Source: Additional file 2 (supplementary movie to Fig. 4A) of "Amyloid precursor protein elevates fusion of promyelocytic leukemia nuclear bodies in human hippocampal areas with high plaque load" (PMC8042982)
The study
The authors ask how the C-terminal fragment of the amyloid precursor protein (APP-CT50) signals to the nucleus with its adapter protein FE65 and the histone acetyltransferase TIP60, which other nuclear proteins are involved, and whether this matters in Alzheimer's disease. They overexpress the components in cultured cells and also examine human brain tissue and cerebral organoids.

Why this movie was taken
It is part of the live-cell description of the nuclear complexes. HEK293 cells overexpress the complex components. The text lists FE65-EGFP plus TIP60 without a fluorophore; the figure legend also lists APP-CT50, so its presence here is unsure. The fluorescent spots are the nuclear complexes. Colour codes z-level (legend: orange to yellow), not different proteins; which colour is higher is not stated. Single panel, confocal. The printed clock runs from 0 to 55:22.502, apparently minutes and seconds. Many file frames are repeats. Scale bar 5 µm.

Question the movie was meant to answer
Do the nuclear complexes change in position, number, size or appearance over time, and if so how?

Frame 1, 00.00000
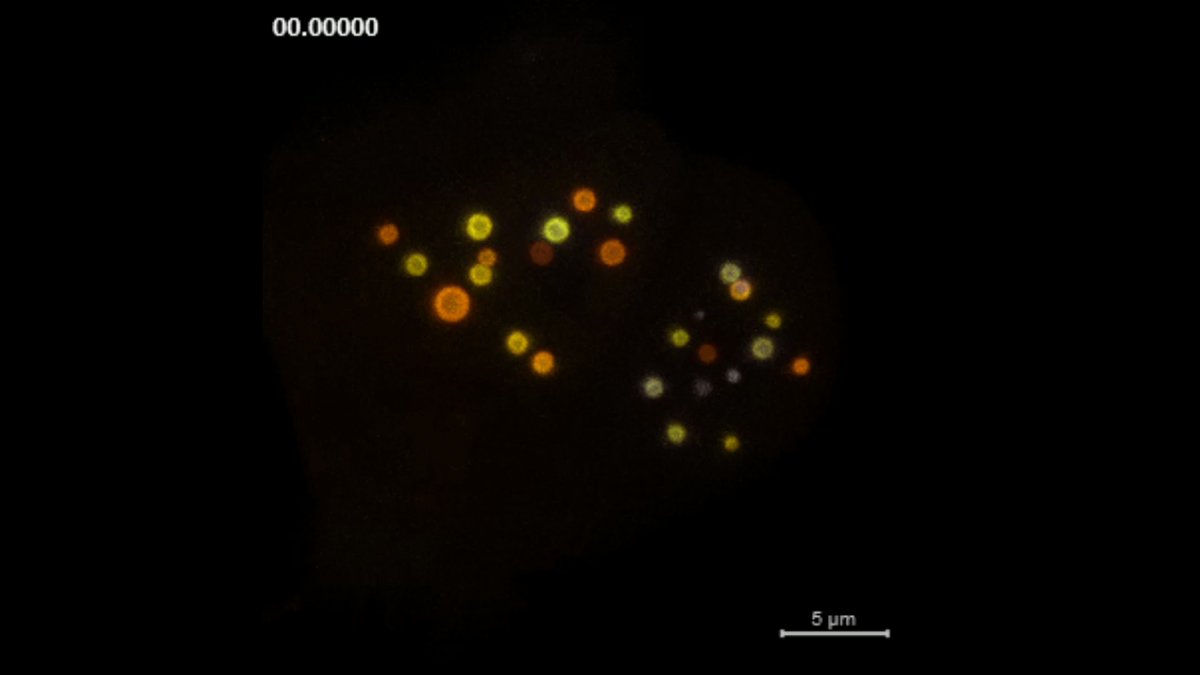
FE65 is an adapter protein: in other work, its PTB2 domain binds the intracellular tail of APP (PMC5425604) and FE65 links that tail to the histone acetyltransferase TIP60, offering a route from a membrane protein to chromatin. In HEK293 cells the three gather into spherical nuclear complexes, and without added TIP60 neither FE65 nor the APP fragment accumulates in the nucleus (PMC3783399). Here FE65-EGFP and unlabelled TIP60 are overexpressed; APP-CT50 may also be present, but only FE65 is visible. The experiment asks whether these complexes are fixed structures or whether they move, grow, fuse or disappear over about 55 minutes.

At the start, assembly is already well advanced. FE65 is concentrated in roughly 26 discrete bodies, about 0.4 to 1.7 µm across, with only a faint haze around them, so much of the labelled protein is probably in the complexes. The haze outlines two neighbouring cells, each with an oval about 1.6 to 1.8 times as bright as its cytoplasm that encloses one group of bodies. These are therefore very probably two nuclei, although no nuclear marker is used; a dark hole in the larger one may be a nucleolus. The bodies occupy different depths, so some that touch in projection may not be in contact.

Their round outlines suggest surface tension, as in liquid-like condensates, but shape alone cannot prove that. In the largest body FE65 is about 1.5 times as bright at the rim as in the core, perhaps because other components fill the centre or because FE65 coats the surface. Touching pairs at similar depth are where fusion could be tested.

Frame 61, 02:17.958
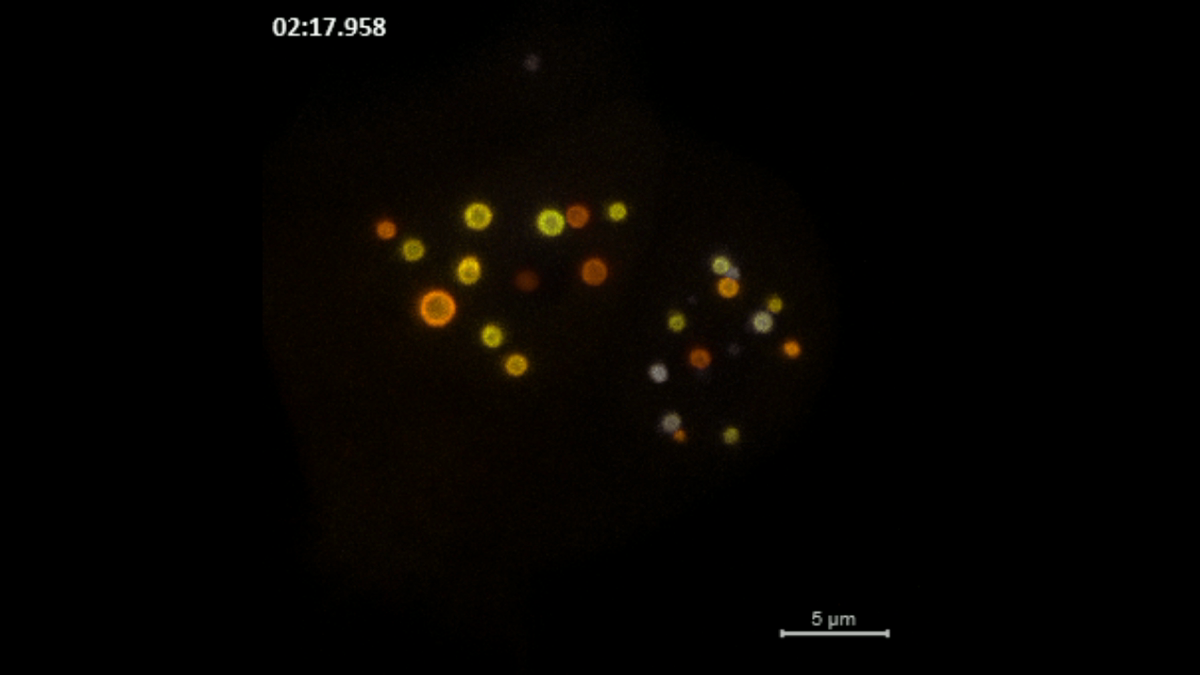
The nuclear complexes are mobile but hold together, and much of their motion seems to come from the nuclei themselves. Over about two minutes many FE65 bodies travel roughly 0.5 to 1.5 µm, neighbours often moving together, while bodies at different depths shift in different directions. This suggests that the nuclei are rolling or deforming, with smaller independent movements of the complexes on top.

In the larger group, two bodies that began about 0.85 µm apart gradually overlap and now appear as one slightly elongated body. This is a candidate fusion, since a liquid-like droplet could still be rounding up. However, they started at different depths, and the same shear could simply stack them; a lasting single sphere would favour fusion.

Two apparently new small bodies emerge from beside larger ones, so they were probably hidden rather than newly assembled. Most large complexes keep their size and FE65-rich rim, showing no rapid growth or dissolution.

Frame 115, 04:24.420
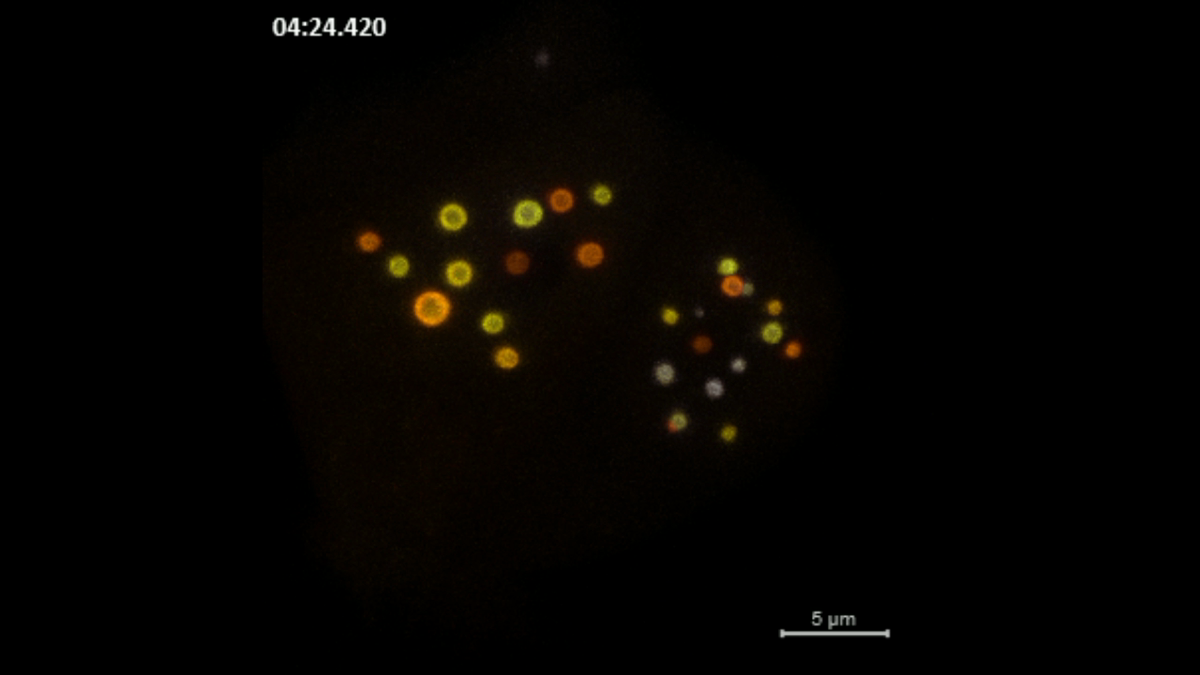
Two FE65 complexes in the larger group now look truly fused. The elongated body became round within about 23 seconds and has remained a single sphere with one continuous FE65-rich rim for over a minute and a half. Such rounding is expected when surface tension pulls merged liquid-like material into a sphere. Size supports this: the two precursors measured about 1.07 and 0.87 µm across, which would pool into a sphere of about 1.24 µm, and the new body measures 1.21 to 1.28 µm. Two complexes merely stacked in depth would have looked no wider than the larger one, so stacking is now unlikely.

Proximity alone does not cause fusion: a nearby pair that seemed to touch at different depths has drifted apart, with both partners intact. In the smaller group, a tiny complex has slid across a larger one but still sits at a distinct depth, so this is probably overlap.

Most of the smaller group shifts the same way in depth. Complexes at one extreme brighten, including two that were barely visible, while a complex at the other extreme dims. The nucleus is therefore probably moving or tilting through the imaged volume, rather than assembling and dissolving complexes.

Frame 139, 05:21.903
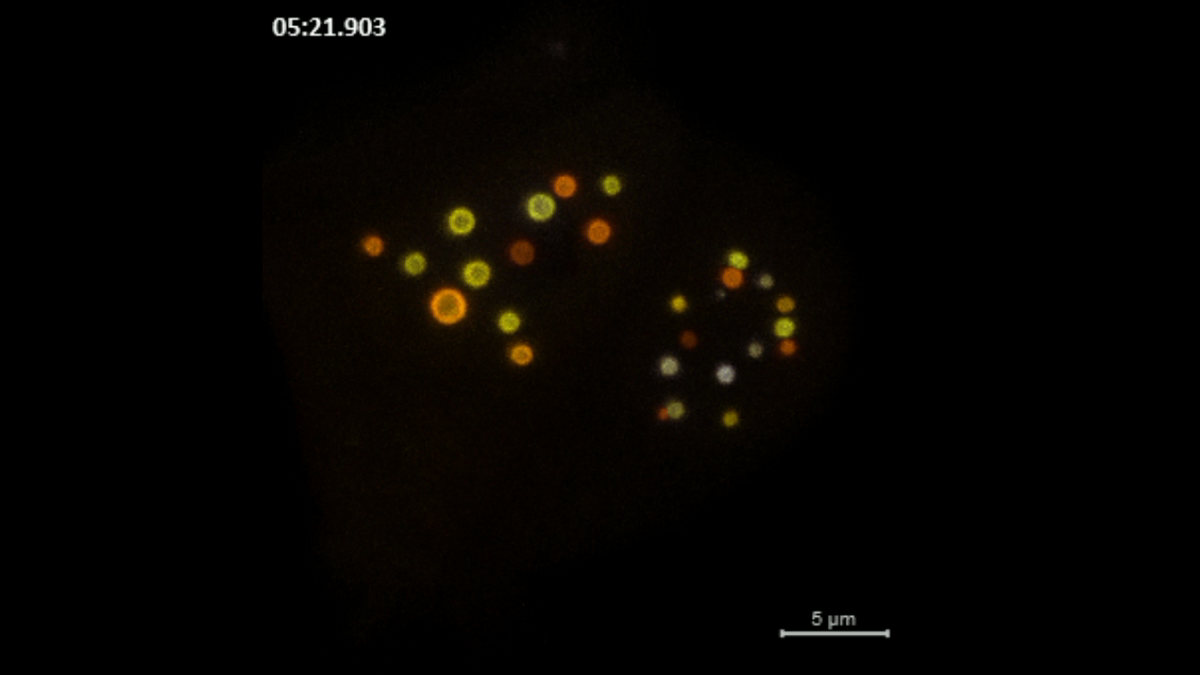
The nucleus holding the smaller group appears to be rolling and carrying its FE65 complexes with it. Displacement there now depends on depth: over about a minute, most complexes at one extreme travel roughly 0.5 to 1.3 µm in one direction, those between move less, and those at the other extreme stay nearly in place or move up to about 0.65 µm the opposite way. Random diffusion would not sort motion by depth. In other cells, cytoskeletal motors such as dynein can rotate nuclei, but the driver here is unknown. The larger group mainly shifts and turns within the imaging plane.

This shear also tests contacts. The tiny complex overlying a larger one slides out to its side, and another overlapping pair separates from about 0.7 to 1.6 µm, all partners intact. These were therefore overlaps, not mergers.

All 27 complexes in the two groups persist, none splits, and the larger ones keep their size and FE65-rich rims. No new fusion is visible, so the complexes are mobile but stable on this timescale.

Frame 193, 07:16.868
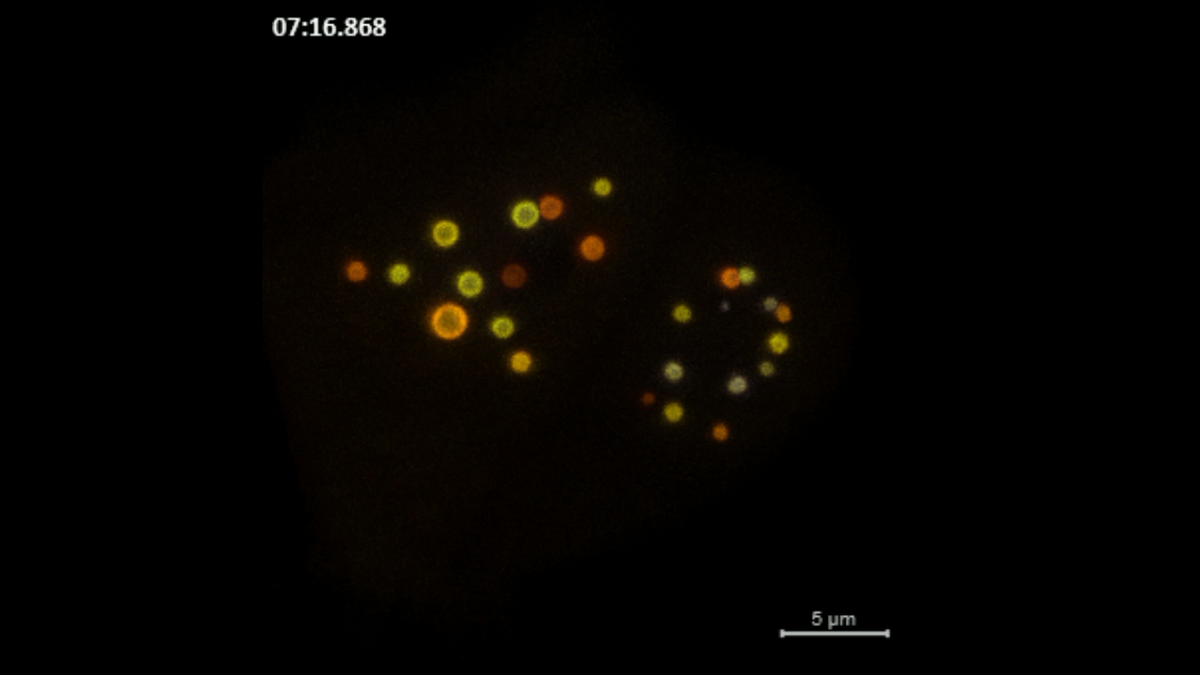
Both nuclei now appear to be rolling, in opposite senses. In the larger group, FE65 complexes nearest one depth extreme mostly move 0.8 to 1.4 µm, while those at middle depths move about 0.3 to 0.9 µm broadly the same way. That group previously seemed to shift mainly in plane. In the smaller group the sorting is reversed: complexes at the opposite extreme move most, and a tiny one at the first extreme moves backwards. Opposite shear argues against stage drift as the main cause, although a shared depth shift could include focus drift.

Rolling again separates overlap from fusion. Two complexes in the smaller group cross almost completely, then reappear side by side, intact. Two others there are no longer visible: one slid across a neighbour and was lost from view, the other was already faint. Concealment or exit from the imaged volume is likelier than dissolution, but merger cannot be excluded.

All 12 complexes in the larger group persist, and the largest keep their size and FE65-rich rims.

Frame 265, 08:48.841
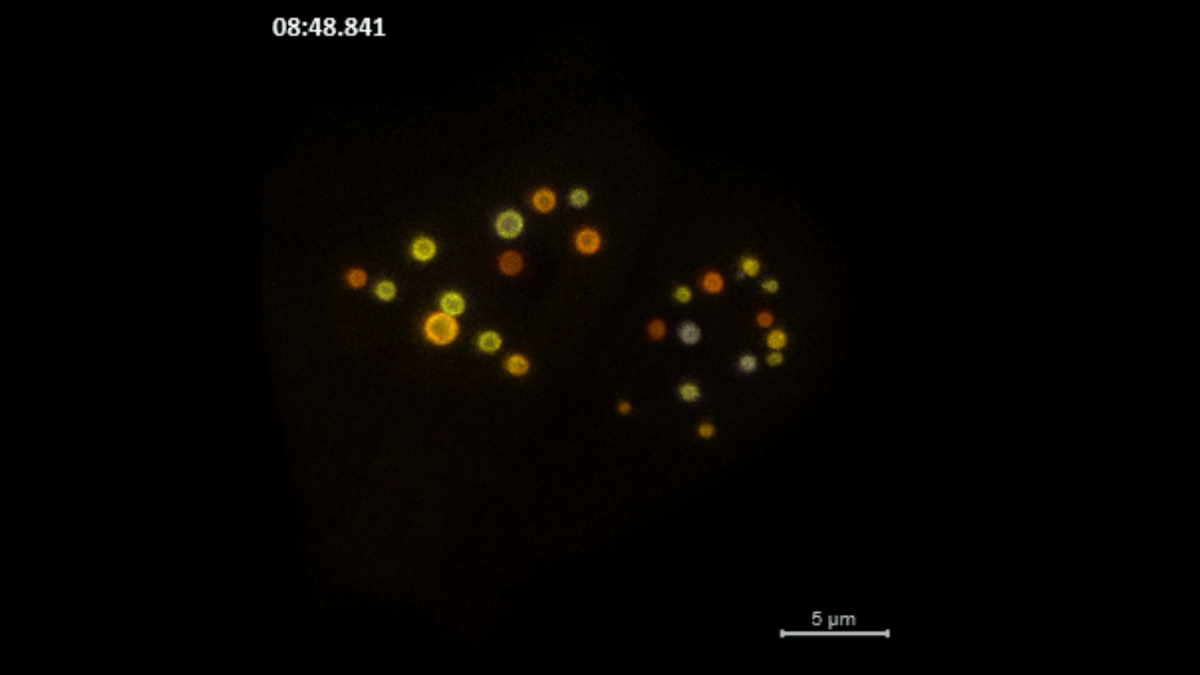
The smaller group's nucleus now behaves much like a rolling ball. Its FE65 complexes at one depth extreme move about 0.9 to 2 µm, while those nearer the other mostly move 0.6 to 1.2 µm in roughly the opposite direction. Those on the side facing the larger group mostly shift one way in depth and several on the far side shift the other, which focus drift alone could not produce. The larger group still shears in the opposite sense, with some complexes travelling about 1 µm and others at a different depth less than 0.7 µm.

Both complexes lost from the smaller group come back within about 12 seconds, by 7:28, dimly and next to where they vanished. They had therefore not dissolved or merged; a neighbour or the edge of the imaged volume had hidden them. One then brightens steadily. The other slides toward a brighter complex at the opposite depth and is hidden again by about 8:25.

In the larger group, the largest complex and a neighbour close from about 2 to 1.3 µm, centre to centre. Their outlines meet but remain distinct at different depths, so this looks like overlap or contact rather than fusion. Two other close pairs separate intact, and all 12 complexes in the larger group persist.

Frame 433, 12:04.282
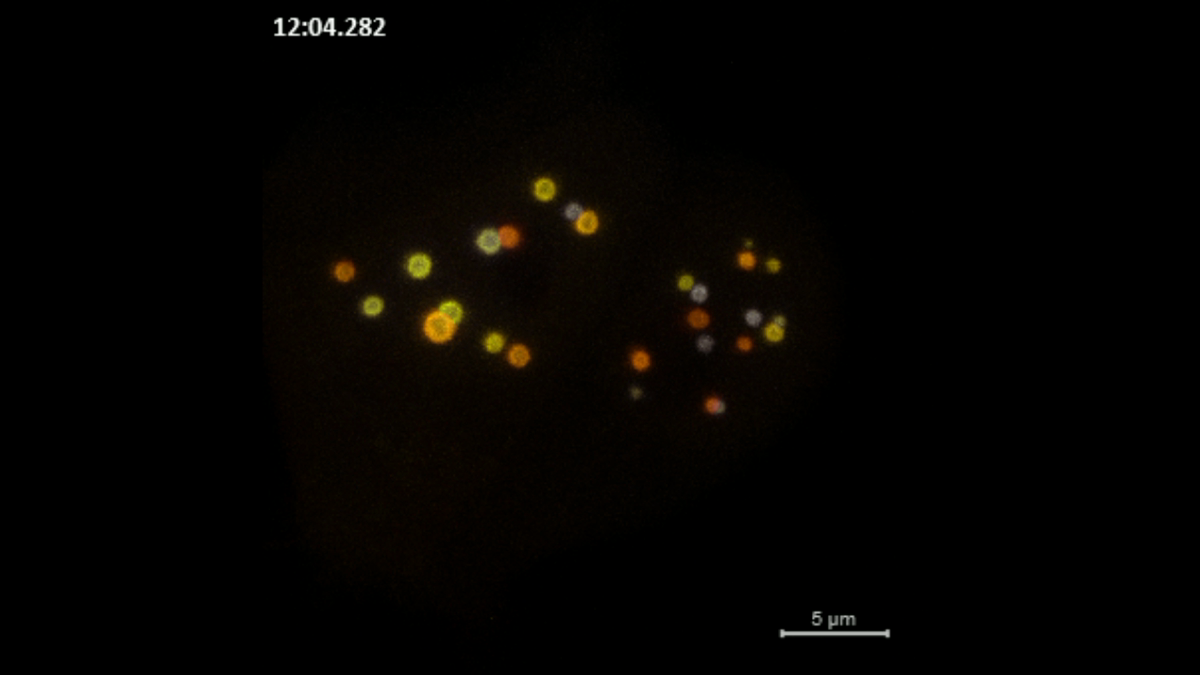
Both nuclei rotate in bursts rather than steadily. For over a minute their FE65 complexes make little net progress. The smaller group then lurches: between about 10:32 and 10:55, complexes near one depth extreme jump roughly 1.3 to 1.6 µm while those near the other move the opposite way. By the end several have travelled about 1.5 to 2.4 µm. The larger group follows with weaker, later shear, in which some complexes move about 1.2 µm. Such stop-and-go motion would fit intermittent cytoskeletal pulling, but that is a guess.

The complex that had slipped behind a brighter one emerges from beside it by about 9:35, brightens and sweeps about 3 µm. It restores the earlier count of 15, so both complexes that had vanished were hidden or out of range, not merged or dissolved.

All 12 complexes in the larger group persist, but the FE65-rich rim is softening. In the largest, still at a similar depth, the rim has fallen from about 1.5 to 1.25 times the core, because the core has brightened while the rim has not; an overlapping neighbour may add to this. The two now lie about 0.8 µm apart, centre to centre, yet keep separate outlines and depths. Other new contacts also join different depths, so no fusion is evident.

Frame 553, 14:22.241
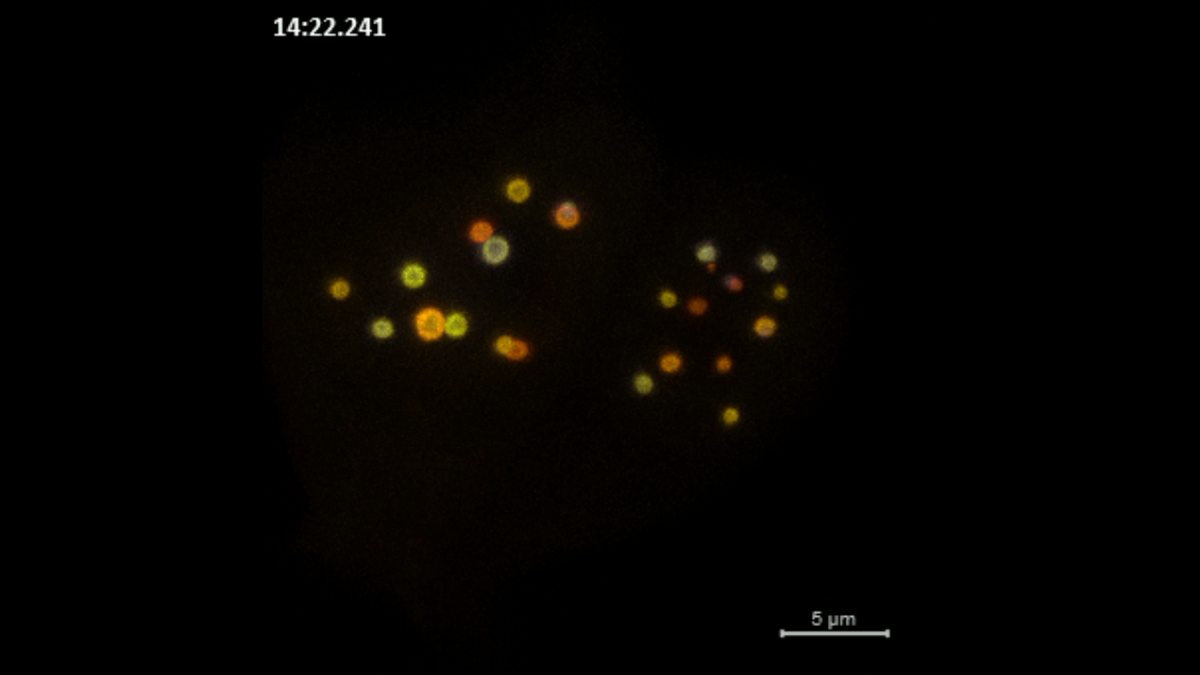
The smaller group's nucleus makes another rolling turn, concentrated in a burst between about 12:50 and 13:13. FE65 complexes near one depth extreme mostly jump 0.9 to 1.4 µm, while several near the other move about 1 µm the opposite way; a weaker burst follows at the end. Complexes at opposite edges of this group also change depth in opposite directions, as expected when a rolling body lifts one side and lowers the other.

In the larger group, the largest complex and its neighbour separate from about 0.8 to 1.25 µm, both intact, so their earlier contact was not fusion. Another pair slides past each other and a third stacks almost completely, but partners remain distinguishable at different depths. All 12 complexes persist with no obvious growth.

One faint complex in the smaller group disappears beside a larger one at a depth extreme. It probably left the imaged volume or became hidden, although merger or dissolution cannot be excluded.

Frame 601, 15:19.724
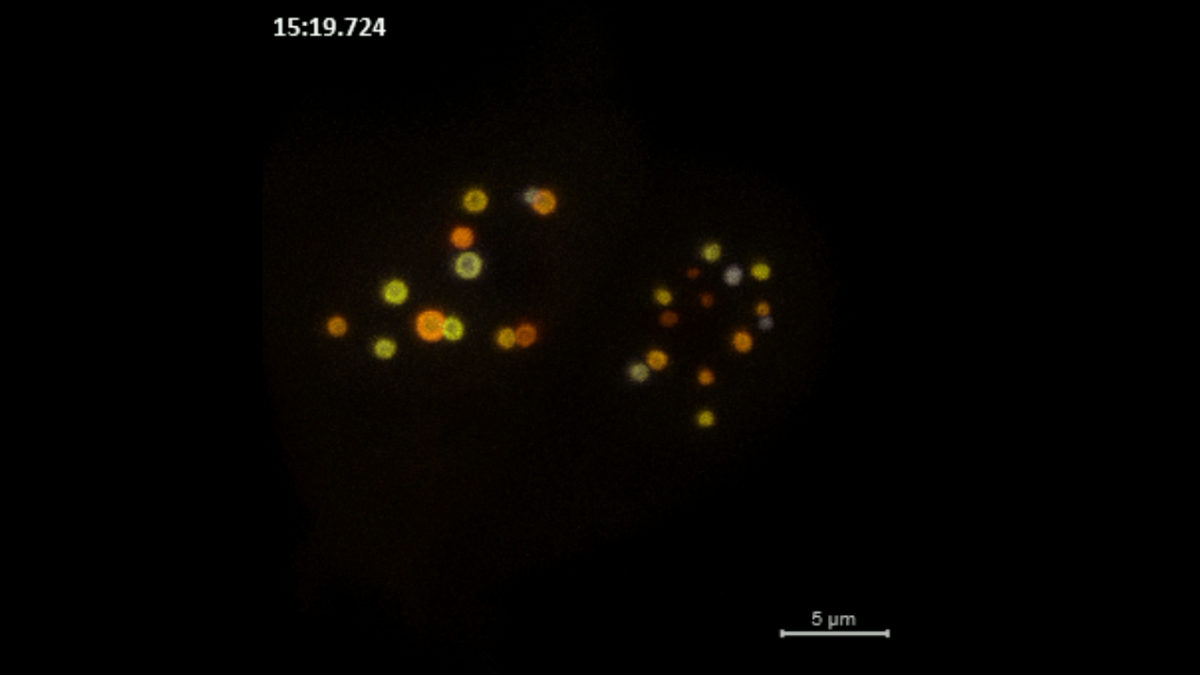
The larger group's nucleus now appears to turn mainly in the imaging plane. Complexes at the periphery follow an arc while the largest stays almost still: the upper ones travel about 1 to 2 µm toward one side, those on the outer flank swing down about 1 to 1.7 µm, and those facing the smaller group rise up to 0.75 µm. A fixed pivot argues against stage drift. For several outer complexes nearly half the motion comes in the last 11 seconds, another burst.

The smaller group still shears by depth: complexes near one extreme mostly move 0.9 to 1.5 µm, while most near the other move less than 0.6 µm. Its flanks also shift in the opposite rotational sense to the larger group.

This motion resolves more overlaps. In the larger group the stacked pair slides apart to about 0.7 µm, intact. In the smaller group a small complex emerges from behind a larger one, so it was probably hidden rather than newly assembled. All 12 complexes in the larger group persist, with no fusion or obvious growth.

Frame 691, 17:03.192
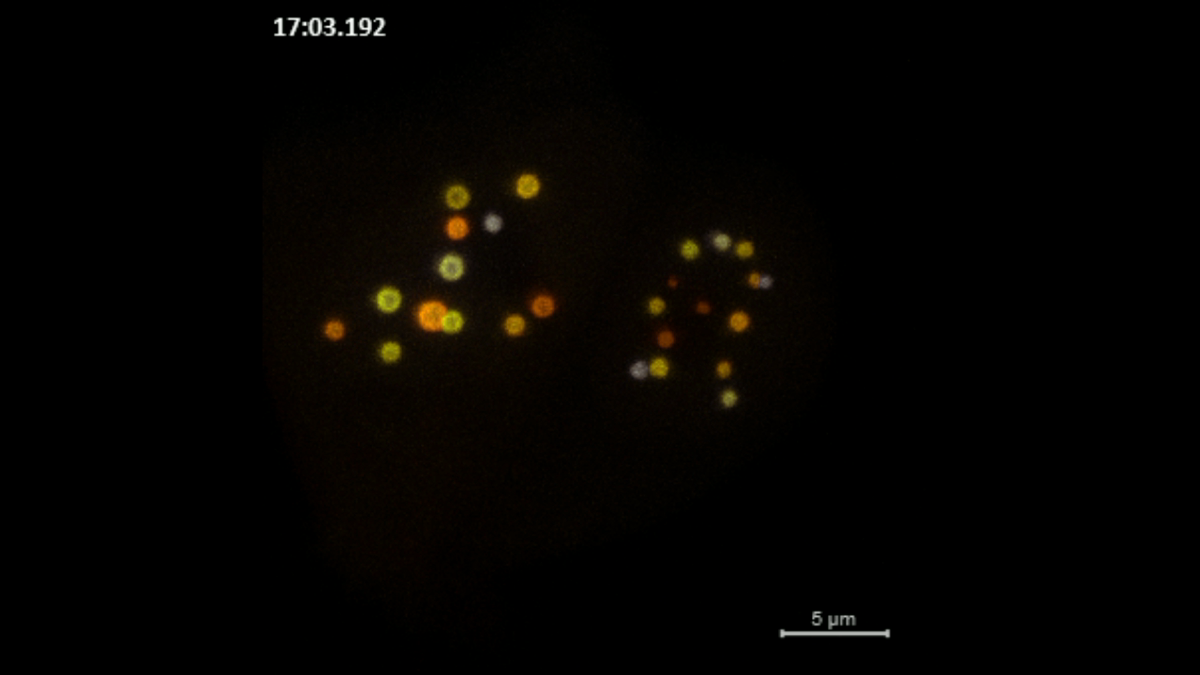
Both nuclei now seem to turn in the same sense within the imaging plane, carrying their FE65 complexes in bursts at different times. The smaller group had been counter-turning; now its flanks move in opposite directions around a nearly still centre, mostly in a burst between about 16:05 and 16:28, with outer complexes travelling up to about 1.9 µm. The larger group continues its earlier turn, with its strongest movement after 16:40. Separate timing argues against stage motion and suggests each nucleus is driven independently, by an unknown force.

Contacts are again undone. In the larger group, a pair overlapping at different depths opens from about 0.65 to 2.4 µm and two other close pairs also part, all partners intact. The largest complex and its neighbour still overlap as distinct bodies.

One small complex in the smaller group nearly vanishes at a depth extreme, then brightens again within about 23 seconds. Brief exit from the imaged volume explains this better than dissolution and reassembly. All 26 visible complexes persist, without fusion or obvious growth.

